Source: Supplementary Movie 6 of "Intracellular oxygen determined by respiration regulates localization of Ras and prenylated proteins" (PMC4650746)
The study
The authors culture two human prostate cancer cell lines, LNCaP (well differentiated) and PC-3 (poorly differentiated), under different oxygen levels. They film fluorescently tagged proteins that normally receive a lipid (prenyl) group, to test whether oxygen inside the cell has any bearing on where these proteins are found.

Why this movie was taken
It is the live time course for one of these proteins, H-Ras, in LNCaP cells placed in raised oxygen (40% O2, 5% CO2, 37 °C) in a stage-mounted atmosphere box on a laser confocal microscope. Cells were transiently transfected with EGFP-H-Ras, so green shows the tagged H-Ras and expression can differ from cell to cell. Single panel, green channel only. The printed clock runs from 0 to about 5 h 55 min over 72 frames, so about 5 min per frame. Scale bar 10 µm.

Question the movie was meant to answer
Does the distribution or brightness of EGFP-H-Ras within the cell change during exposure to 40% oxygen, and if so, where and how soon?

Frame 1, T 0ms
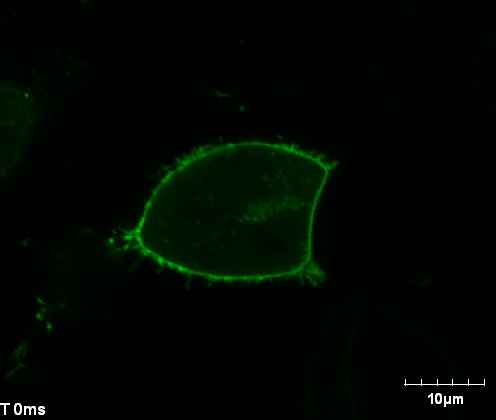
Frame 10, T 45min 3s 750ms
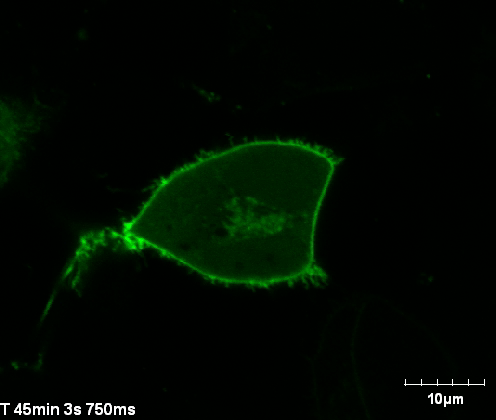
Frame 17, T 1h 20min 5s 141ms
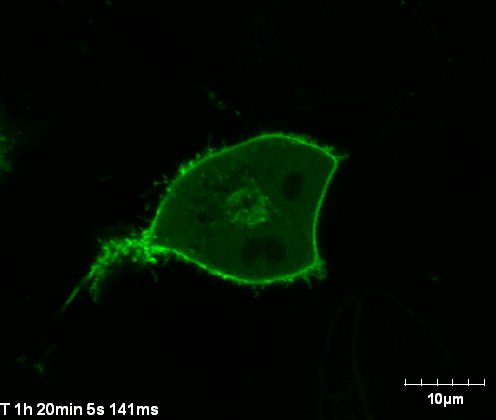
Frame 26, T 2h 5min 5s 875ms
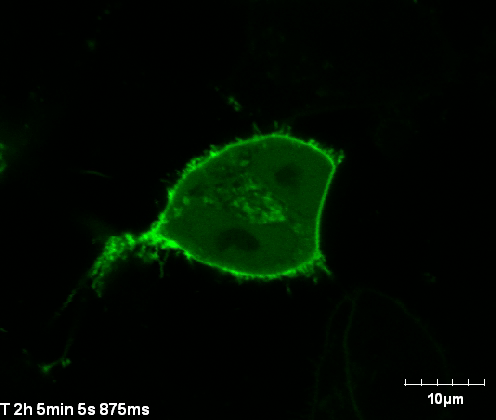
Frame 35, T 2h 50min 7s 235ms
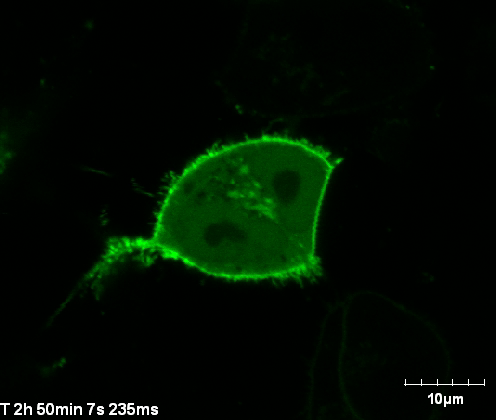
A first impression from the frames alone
The inward shift in H-Ras is early and limited: the interior outpaces the rim for about two hours, then both rise nearly in parallel. Seen: the interior is very dark at T 0 and clearly filled by about 2 h, while the rim stays unbroken and brightens less. The earlier notes estimate the rim-to-interior ratio falling from nearly five to about two and a half by 2 h 5 min and changing little after that. Known: unfarnesylated H-Ras is soluble, and the surface pool depends on farnesylation, palmitoylation and traffic. Inference: a step to a new steady state is what a quick partial block of lipidation or delivery would give, with new protein adding to the soluble pool while old protein stays at the surface. Saturation of prenylation by rising expression is an equal rival, and early focal change or late display saturation of the rim could shape the curve. Nothing shown indicates transfer from the surface.

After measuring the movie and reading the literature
Cell interior gains H-Ras faster than its edge
In the one bright cell filmed at raised oxygen, tagged H-Ras builds up everywhere but, for its starting level, faster inside the cell than at its edge; simple build-up on top of an edge pool already present accounts for most of this, and whether oxygen plays any part is untested.

Key limits first: one bright cell, no H-Ras time course at 20% oxygen (0 of 5 other movies), and no test of synthesis or prenylation. What happens is measured; why is not.

H-Ras needs a farnesyl lipid, then palmitate, to stay at the plasma membrane; without farnesyl it is soluble. The authors say raised oxygen drives it to the membrane. The first reader saw the interior outpace the rim for two hours and inferred a quick, limited block.

The observation holds in 1 of 1 bright cell, on both walls measured. The rim-to-interior ratio falls from 4.3/4.0 to about 2.5 near 2 h and to 2.1/2.3 at the end. Early saturation is absent and rim width is constant. Removing the nucleolus-like level as haze leaves the same shape, 7.6 to 3.6 to 3.0. Slow focus and shape change remain, and the walls disagree in the first hour.

The inferred step is weaker. In grey levels the rim gains more than the interior in both periods. Rim against interior lies near a straight line with an offset (r2 0.976), so an existing surface pool plus a near-fixed split of added signal gives a fast then slow fall. The line is not perfect: its slope rises later, about 1.5 to 1.9 (right) and 1.3 to 2.1 (top), with wide early ranges. That is opposite to a growing block, and also against overload growing within this cell.

A soluble pool is likely real: presumed nuclei fill to about cytosolic level, nucleolus-like bodies stay dark, and signal just outside the membrane is 6 against 99 inside. This counts against the paper's bleed-through suggestion.

Of two dim neighbours, none shows a falling ratio. The usable one gains 5.6 to 9.2 rim units per interior unit against about 1.6-1.9 in the bright cell. That suggests expression matters, but its interior is only 1-3 grey levels above background and focus is uncertain.

The paper shows this cell in Fig 3c, concedes a cytosolic rise, and does not measure it. Its graph (n=7) has hyperoxia raising the ratio; this cell's falls by my measure. This movie therefore does not show the net cytosol-to-membrane transfer it is cited for, though rim and perinuclear signal rise. One cell does not refute the population result.

Nearest known work is the statin block-and-release assay. What is left is a caution about one movie: ordinary accumulation is the simplest account, and neither oxygen nor overload is established.

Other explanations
1. Quick partial block of lipidation or delivery by 40% O2 (first reader), about 10%. For: early fall in ratio. Against: rim gains more grey levels than inside throughout; rim share does not drop afterwards; 0 of 2 neighbours show a fall. A block already complete before frame 1 is not excluded.
2. Net transfer of cytosolic H-Ras to the membrane (authors), about 5% for this cell. For: rim and perinuclear signal rise in absolute terms, and rim share rises somewhat late. Against: the inside rises about fivefold; the bright perinuclear level relative to interior goes 2.28 to 1.61 by frame 58, then 2.06 at frame 72.
3. Membrane glow bleeding inward (authors), about 5% as main cause. Against: just outside the rim 6, inside 99; nucleolus-like bodies relatively darker; rim width unchanged. The fall survives removing the nucleolar level. For: the signal outside does rise (3.4 to 6) and haze from above and below may contribute.
4. Focus or shape change as a major contributor, about 15%, mainly the first hour. For: neighbour enters view, cell rounds, two walls disagree early. Against: rim width constant, bodies visible from frame 1.
5. Faster EGFP maturation in more oxygen: untested, can coexist with any of these.
6. Saturation or display scaling: under 2% for frames 1-26; after about frame 53 it lowers the measured rim, so the late ratio is a lower bound.

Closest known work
Nearest: PMC2908739 (opened, passages): statin block and release; unprenylated EGFP-Rabs fill nucleus and cytoplasm, and EGFP-H-Ras reaches Golgi within 30 min of release, then plasma membrane. Same: diffuse signal when prenylation is limiting. Differs: drug block, no oxygen, opposite direction. Left as new: only a measured single-cell relation of rim to interior while EGFP-H-Ras rises.
PMC4650746 (source, opened): same cell, no ratio over time.
PMC7793866 (opened, passages): GFP-PRL-1 without its CAAX is soluble in cytosol and nucleus, and the farnesylated protein keeps a diffusing pool; different protein.
PMC7893820 (opened, passages): excess PDE6delta moves GFP-NRAS to the cytosol; GFP-HRAS unaffected by ICMT loss.
PMC12804145 (opened, passages): endogenous H-Ras leaves the membrane when acylation is blocked; no overload test.
PMC5738693 (opened, passages): statins hinder GFP-K-Ras reaching the membrane.
Searches covered only open titles and abstracts; no direct precedent for expression overload of H-Ras was found, which is weak evidence of absence.

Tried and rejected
Whole-contour rim took in the tail and filopodia; replaced by straight walls. Display offset, saturation and in-plane bleed rejected for the early fall. Single straight line not exact: a late bend towards the rim. Within-cell overload test came out against overload. Upper neighbour not a valid control: r2 0.69 even after frame 30 and it enters focus. Four searches gave no precedent for overload, one none for oxygen and prenylation beyond the source.

